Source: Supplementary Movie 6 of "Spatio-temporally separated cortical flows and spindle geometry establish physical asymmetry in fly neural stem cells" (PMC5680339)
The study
The authors film neuroblasts, the neural stem cells of the Drosophila larval brain, which divide into two cells of different size. They use live imaging, photoconversion, photobleaching, laser cutting and nanobodies to ask how Myosin at the cell cortex is redistributed during division.

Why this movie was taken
It is a comparison for similar experiments on photoconverted Myosin, using a membrane marker instead. A wild-type third-instar larval neuroblast, isolated and cultured, expresses Gap43::mEos, a membrane marker whose fluorescence changes from green to red when photoconverted. It was converted in a region of the lateral cortex (purple box). Left: unconverted Gap43 (white). Middle: converted Gap43 (white). Right: merge, unconverted green and converted red. One frame every 10.5 s; the printed clock runs from -31.5 s to 157.5 s, with zero presumably at photoconversion (not stated). Scale bar 5 µm.

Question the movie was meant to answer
After a lateral patch of the membrane marker is converted, where is the converted marker found over time as the cell divides?

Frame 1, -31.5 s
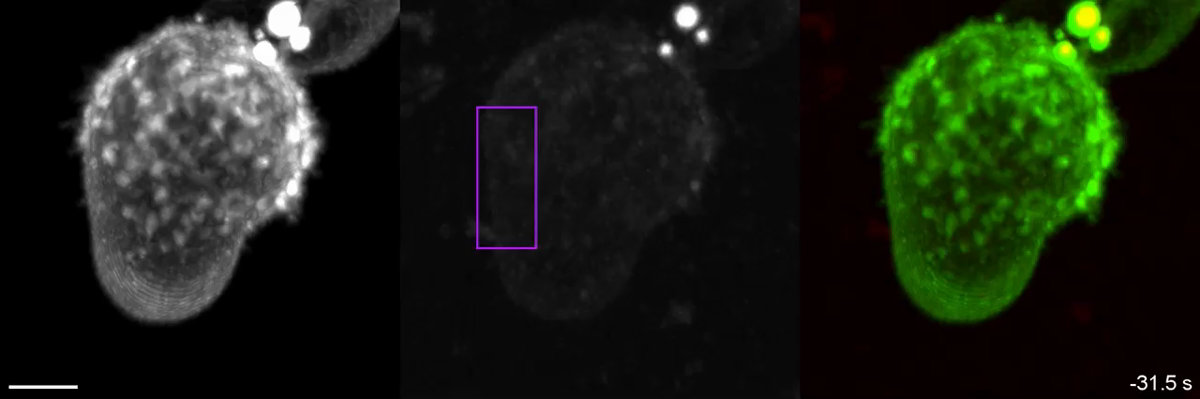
A neural stem cell is partway through shape change for an unequal division that normally gives a large self-renewing neuroblast and a small ganglion mother cell. Its plasma membrane overlies an actin cortex in which Myosin II generates tension. In these cells, Myosin is known to leave the apical cortex first and the basal cortex later (PMC10331462), so the poles relax and expand at different times while Myosin gathers at the furrow.

Gap43::mEos should sit on the inner face of the membrane through lipid anchors, so it reports the membrane rather than the contractile network. Converting one lateral patch asks whether membrane material is carried directionally, as cortical Myosin might be, or simply spreads by diffusion.

The cell already looks like it is in anaphase. A large, rough body, probably apical, leads into a smaller rounded bulge, presumably the future ganglion mother cell, with a clear indentation on only one flank. Gap43 brightens in spots and short ridges, with fine projections at the edge, suggesting folds, microvilli or membrane domains. The bulge is smoother. In other neuroblasts the basal surface is already smooth in metaphase, when protrusions stand at the apical surface (PMC10331462), so the contrast need not come from stretching. Before conversion, the cell has almost no converted signal; the bright bodies beside it are not part of the tracked pool.

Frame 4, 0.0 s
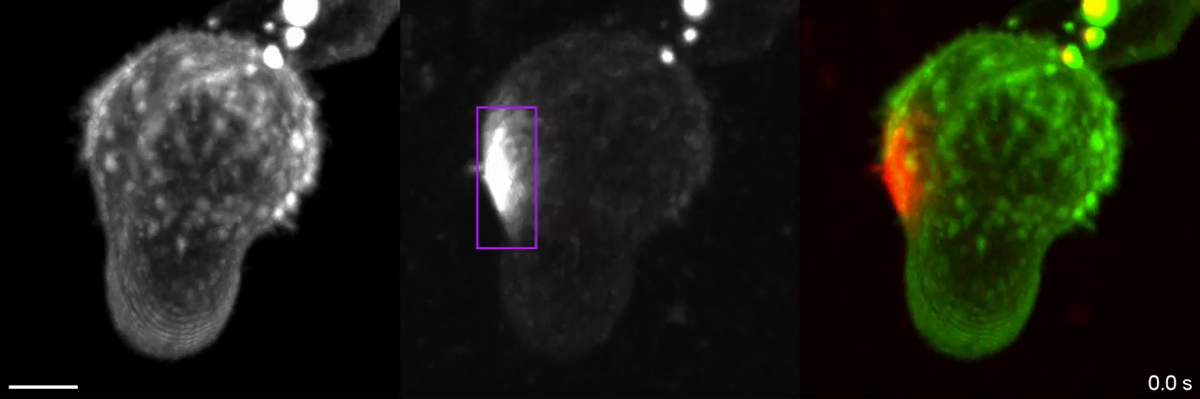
The neuroblast is pushing out its future small daughter while the furrow region starts to form. In half a minute the basal tip advances by about 2.6 µm; the apical pole settles roughly 0.7 µm in the same direction, so the whole cell gains about 2 µm in length. The second flank now bends inward too, leaving a shoulder on each side, but the bulge is nowhere wider than its junction with the body, so there is not yet a true waist. This fits a basal cortex that has relaxed and yields to internal pressure as actomyosin begins to tighten above it, although the membrane marker cannot show that tension directly.

Between -10.5 and 0 s, the laser creates a traceable Gap43 pool on the lateral membrane of the large body, just apical to the forming neck. A fine projection is labelled too, consistent with its membrane being continuous with the patch. Weaker converted signal already fades past the box toward the apical side and across the cell surface. That could be early diffusion of lipid-anchored Gap43 or stray conversion light; one time point shows no direction of transport.

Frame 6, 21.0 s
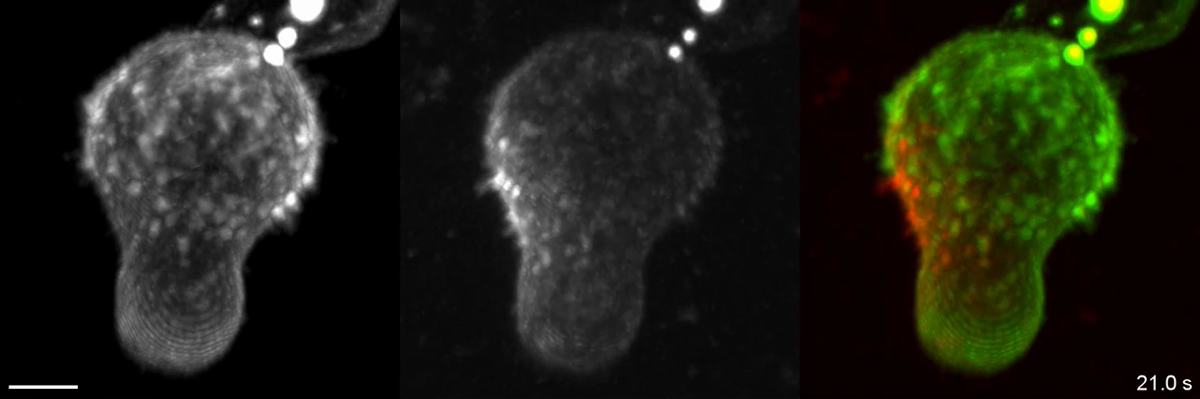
The lateral Gap43 pool disperses within seconds, the behaviour expected of a lipid-anchored protein moving in continuous membrane. By 10.5 s well over half of the converted signal lies outside the converted region, and the small-daughter bulge is already about as bright as it is at 21 s. Signal in the patch is saturated at 0 s, so its exact loss cannot be read. By 21 s about a third remains in the region, while a diffuse converted haze covers the bulge and much of the large body. This strengthens the diffusion reading of the earlier faint spread.

The spread is clearly biased: the bulge gains far more than the apical surface, although the converted zone reaches about as close to one as to the other. Faster mixing through the smoother basal membrane, or membrane flow into the growing bulge, could explain this; the marker alone does not separate them.

The remaining bright spots lie on the flank and its projection, probably because folds and microvilli stack membrane and slow mixing. No compact patch travels toward the furrow.

Meanwhile the bulge lengthens by about another 1 µm and rounds up, and a true waist now appears on both flanks. The neck remains wide, about 9 µm, leaving the daughters' membranes connected.

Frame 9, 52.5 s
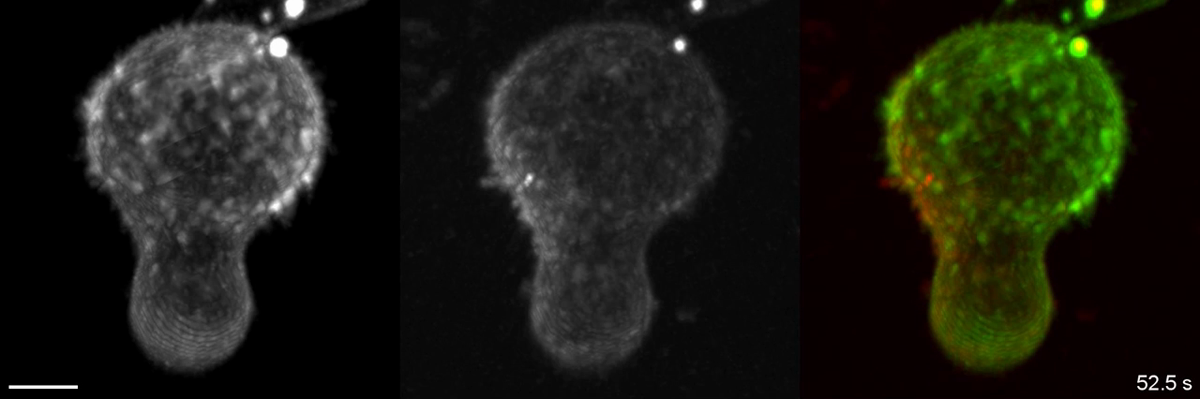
Gap43 keeps mixing through the membrane, but more slowly, as expected when diffusion flattens the gradient that drives it. The flank loses much of its remaining excess and shifts toward a mixed signal, consistent with unconverted Gap43 moving in as converted molecules leave, although bleaching may add to the fading. Converted marker now lies along the flank, apical surface, neck and bulge, but the gradient across the neuroblast is still steep: the original flank is about 2.5 times as bright as the opposite one.

One compact spot and the nearby projection outlast the rest. The spot shifts, if anything, slightly away from the neck, so it gives no evidence for furrow-directed transport; it may be a microvillus, a fold or an internalized vesicle.

The basal bulge has stopped lengthening, while the neck narrows by a little over 1 µm, mostly through inward bending on the converted flank as the bulge tilts toward the other side. The furrow is probably still contracting after polar expansion has slowed, and the open neck still lets membrane exchange between the future daughters.

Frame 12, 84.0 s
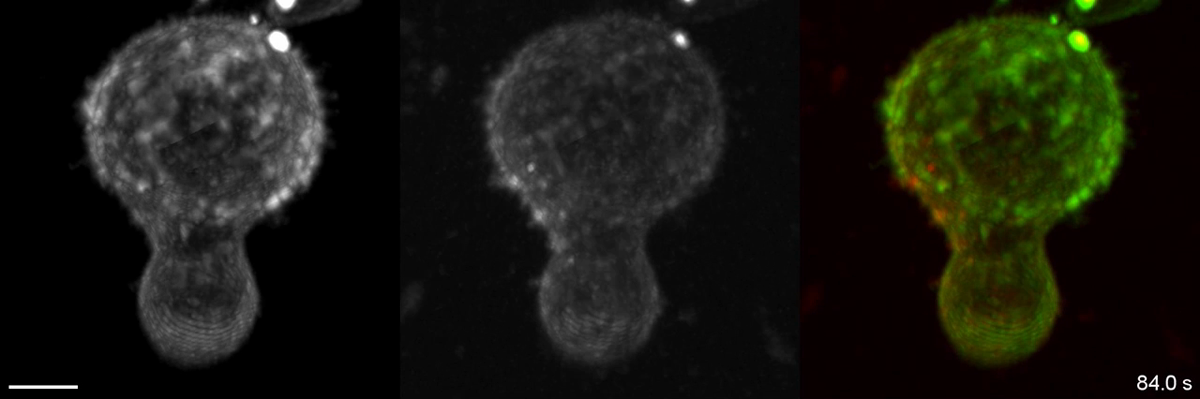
The furrow is still contracting while both future daughters hold their size. The neck narrows steadily by about 1 µm, to about 7 µm, again mainly through inward bending on the converted flank as seen from the neuroblast. The bulge keeps tilting slightly toward the other side, and measured from the bulge's own axis the two flanks close about equally. The bulge becomes rounder without widening. Its tip edges back by about half a micrometre while the apical pole moves outward by a little less, so pole-to-pole length hardly changes; the bulge is perhaps being drawn toward the neuroblast as the neck tightens. Cytoplasm and membrane still connect the daughters. The fine arcs on the bulge are probably optical-section steps, not cytoskeletal hoops.

Converted Gap43 is becoming even across the bulge, but not across the neuroblast, whose far flank has only about half the converted fraction of the bulge and original flank. The excess on the original flank keeps shrinking, leaving a few bright points from there to the near side of the neck. Total Gap43 is also spotty there, so ruffles stacking membrane probably account for them. One point just above the neck stays with the flank as it bends inward; none runs ahead of it into the furrow. Gap43 also forms no band at the neck, unlike what is known for Myosin.

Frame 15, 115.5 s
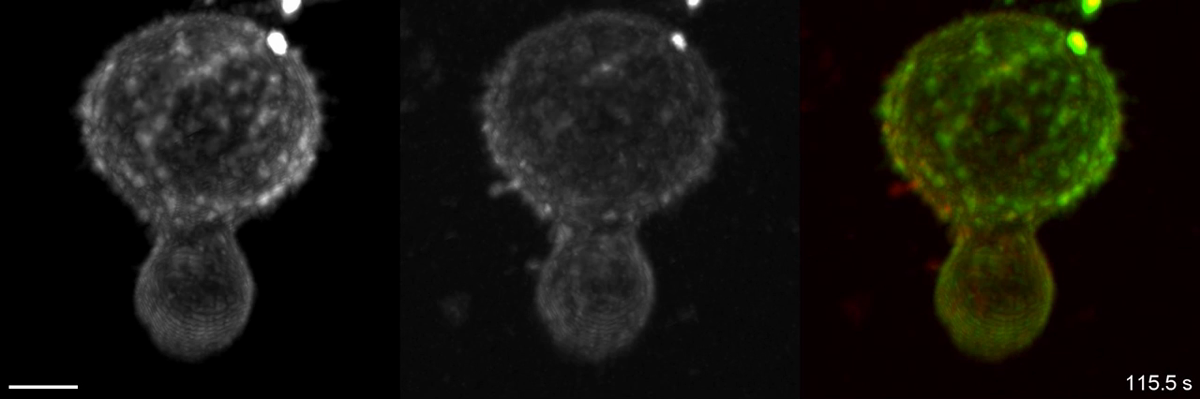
The furrow keeps tightening. The neck loses about another 1 µm but is still about 6 µm wide, so membrane and cytoplasm remain shared. Relative to the neuroblast, ingression is now about equal on the two flanks, as expected of a contractile ring, probably actomyosin, closing from all around. The neuroblast's basal surface flattens into a sharper shoulder beside the neck. The small-daughter bulge holds its size and no longer tilts: it shifts only as much as the neuroblast does.

Converted Gap43 still neither forms a furrow band nor travels there as a patch; the original flank dims only a little more than the cell as a whole. Two short projections, one on the original flank and one on the bulge just below the neck, stand out as rich in converted marker, perhaps because their narrow bases slow exchange. The bulge projection sits slightly nearer the neck than before, as the surface around it is drawn in.

The converted fraction is now similar on both sides of the bulge and on both sides of the neck, while the neuroblast's far flank still has only about half as much. The remaining step therefore lies within the neuroblast's own spotted membrane, not at the neck, which gives no sign of acting as a barrier.

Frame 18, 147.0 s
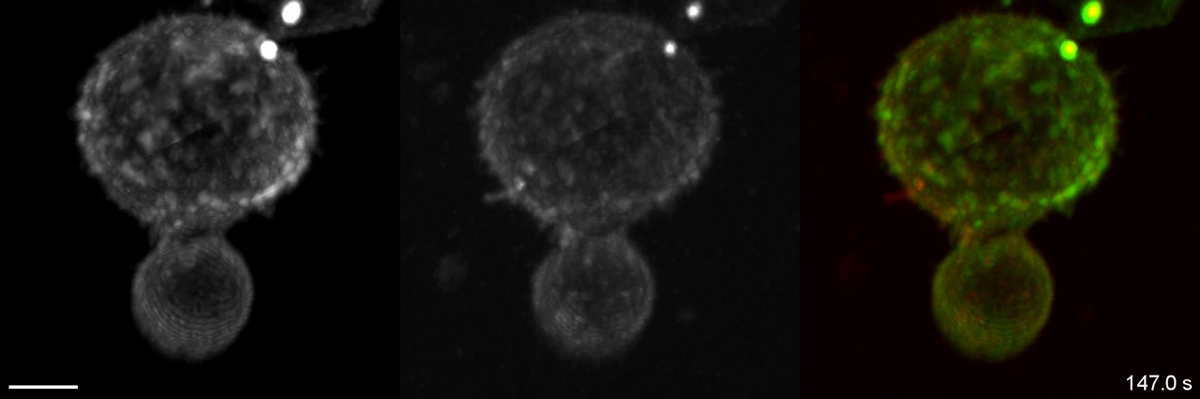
The two future daughters become more distinct as the furrow keeps closing: the neck loses about 1 µm but is still about 5 µm across, so the daughters remain connected. The small daughter keeps its size and becomes nearly spherical as its shoulders round up against the neck. This fits cortical tension evening out while the ring, presumably actomyosin, pinches.

Converted Gap43 hardly redistributes further. The bulge and original flank keep a higher converted fraction than the far side of the neuroblast, and no furrow band forms. The bulge and both sides of the neck still match one another, so slow mixing across the neuroblast's large, folded surface is a better explanation than restricted passage through the neck.

The flank projection persists, with a bright spot at its base, but the one on the bulge is gone by 126 s, so slow exchange there is not supported; it may have retracted or left the imaged volume.

On the neuroblast, Gap43 spots persist at about the same size while the bulge stays smooth, so the two daughters keep different membrane textures as they separate.

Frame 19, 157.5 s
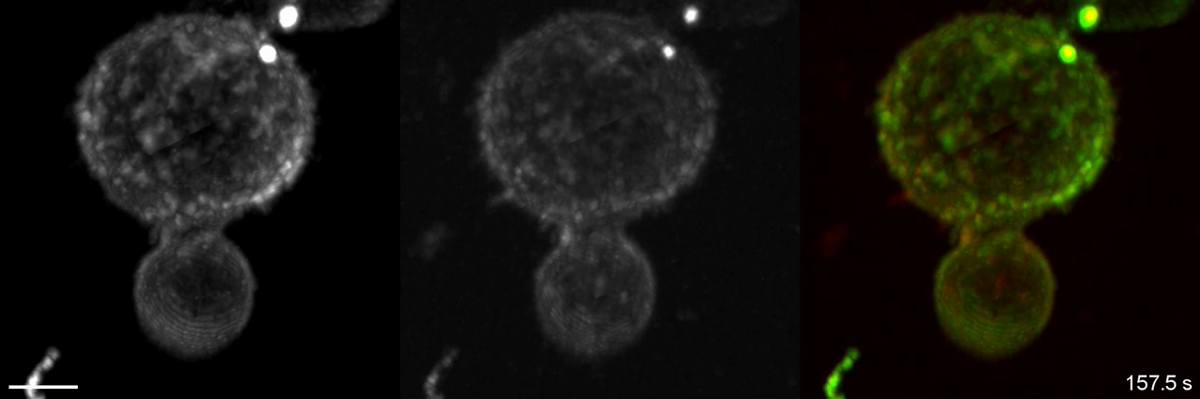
The division is still unfinished when the movie ends. The neck does not measurably narrow in this interval and, at about 5 µm between its outer edges, leaves the daughters connected. Both daughters keep their size, so polar expansion is over while the furrow still has to close.

Converted Gap43 barely changes overall: it covers both daughters, still relatively enriched in the small daughter and along the neck's original side, without a furrow band. The bright spots at the base of the flank projection have faded, leaving a shorter, dimmer stub. Their membrane may have mixed or been retracted, or they may have left the imaged volume, so they give no sign of a lasting store.

Overall, the patch dispersed mostly within about 20 s and then equilibrated slowly and incompletely. This favours diffusion in continuous membrane, with possible help from flow into the growing bulge. A marker that mixes this fast would also hide a slow flow of the membrane beneath it, so the movie does not show that the membrane stands still. It does show that lipid-anchored membrane protein is not held as a lateral patch; any Myosin that stays confined and moves to the furrow would need to be held by something else, most likely the actin cortex.

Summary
A neuroblast divides unequally by letting its poles expand while a furrow, presumably driven by actomyosin, cuts nearer one end. Gap43 reports the plasma membrane around this machinery, not the contractile force. At -31.5 s the cell is already asymmetric, with a rough large body, a smoother bulge (probably the basal, future ganglion mother cell) and an indentation on one flank. By 21 s the cell has lengthened by about 3 µm, its basal tip advancing a little more, and a waist has formed on both flanks. Elongation stops between about 30 and 50 s, but the neck keeps closing, from roughly 9 µm at 21 s to about 5 µm between outer edges at 157.5 s, while the small daughter rounds up. The division is unfinished at the end.

The lateral patch converted at 0 s spreads so fast that by 10.5 s well over half of the converted signal lies outside the converted region and the bulge is filled; much of the large body follows by 21 s, as expected for lipid-anchored protein diffusing in continuous membrane. Mixing then slows and stays incomplete.

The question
Converted Gap43 starts on the large body's lateral membrane beside the forming neck, spreads within about 20 s, and ends up over both future daughters. It never forms a furrow band, and no coherent patch moves there. The 0, 10.5 and 21 s frames show the dispersal; 84-157.5 s show the broad distribution, with a remaining excess in the small daughter and on the original flank. In the study's companion movie of laterally converted Myosin (Supplementary Movie 4), the patch instead stays compact, shortens and shifts by several micrometres, in keeping with its described movement to the furrow.

The movie answers clearly where the marker goes, but only partly how. Diffusion fits best, yet membrane flow into the bulge could contribute, and fast diffusion would hide a slow flow. Unconverted signal falls by about half over the movie, probably by bleaching, so converted fractions compare places better than times. This is one cell.

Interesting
The bulge membrane is smooth while the neuroblast stays spotted and fringed with projections (all frames). The difference is clear, its cause open. In other neuroblasts the basal surface is already smooth in metaphase, and blocking apical protrusions did not prevent division, which argues against protrusions as an essential membrane store (PMC10331462). Electron microscopy, or paired membrane and actin imaging from metaphase on, could test whether folds are used up.

The furrow indents first on the flank opposite the converted one, then, seen from the neuroblast, mainly on the converted flank (about 21-84 s), and then about equally. The bulge tilts during the middle phase, and from about 52 s the two flanks close at similar rates around the bulge's own axis, so tilting explains much of the switch. Uneven ring contraction remains possible early on; end-on imaging of Myosin in isolated cells would help.

The small daughter keeps a higher converted fraction than the neuroblast's far side through 157.5 s. From about 105 s the bulge and both sides of the neck match, and the step lies on the neuroblast's own surface, so the neck is probably not the barrier. The spotted membrane may slow spread: in the apical-conversion control (Supplementary Movie 5) the patch stays peaked for about a minute and the bulge fills last. Confidence is moderate; converting equal patches on smooth and spotted membrane, or bleaching the bulge as the neck narrows, would test it.

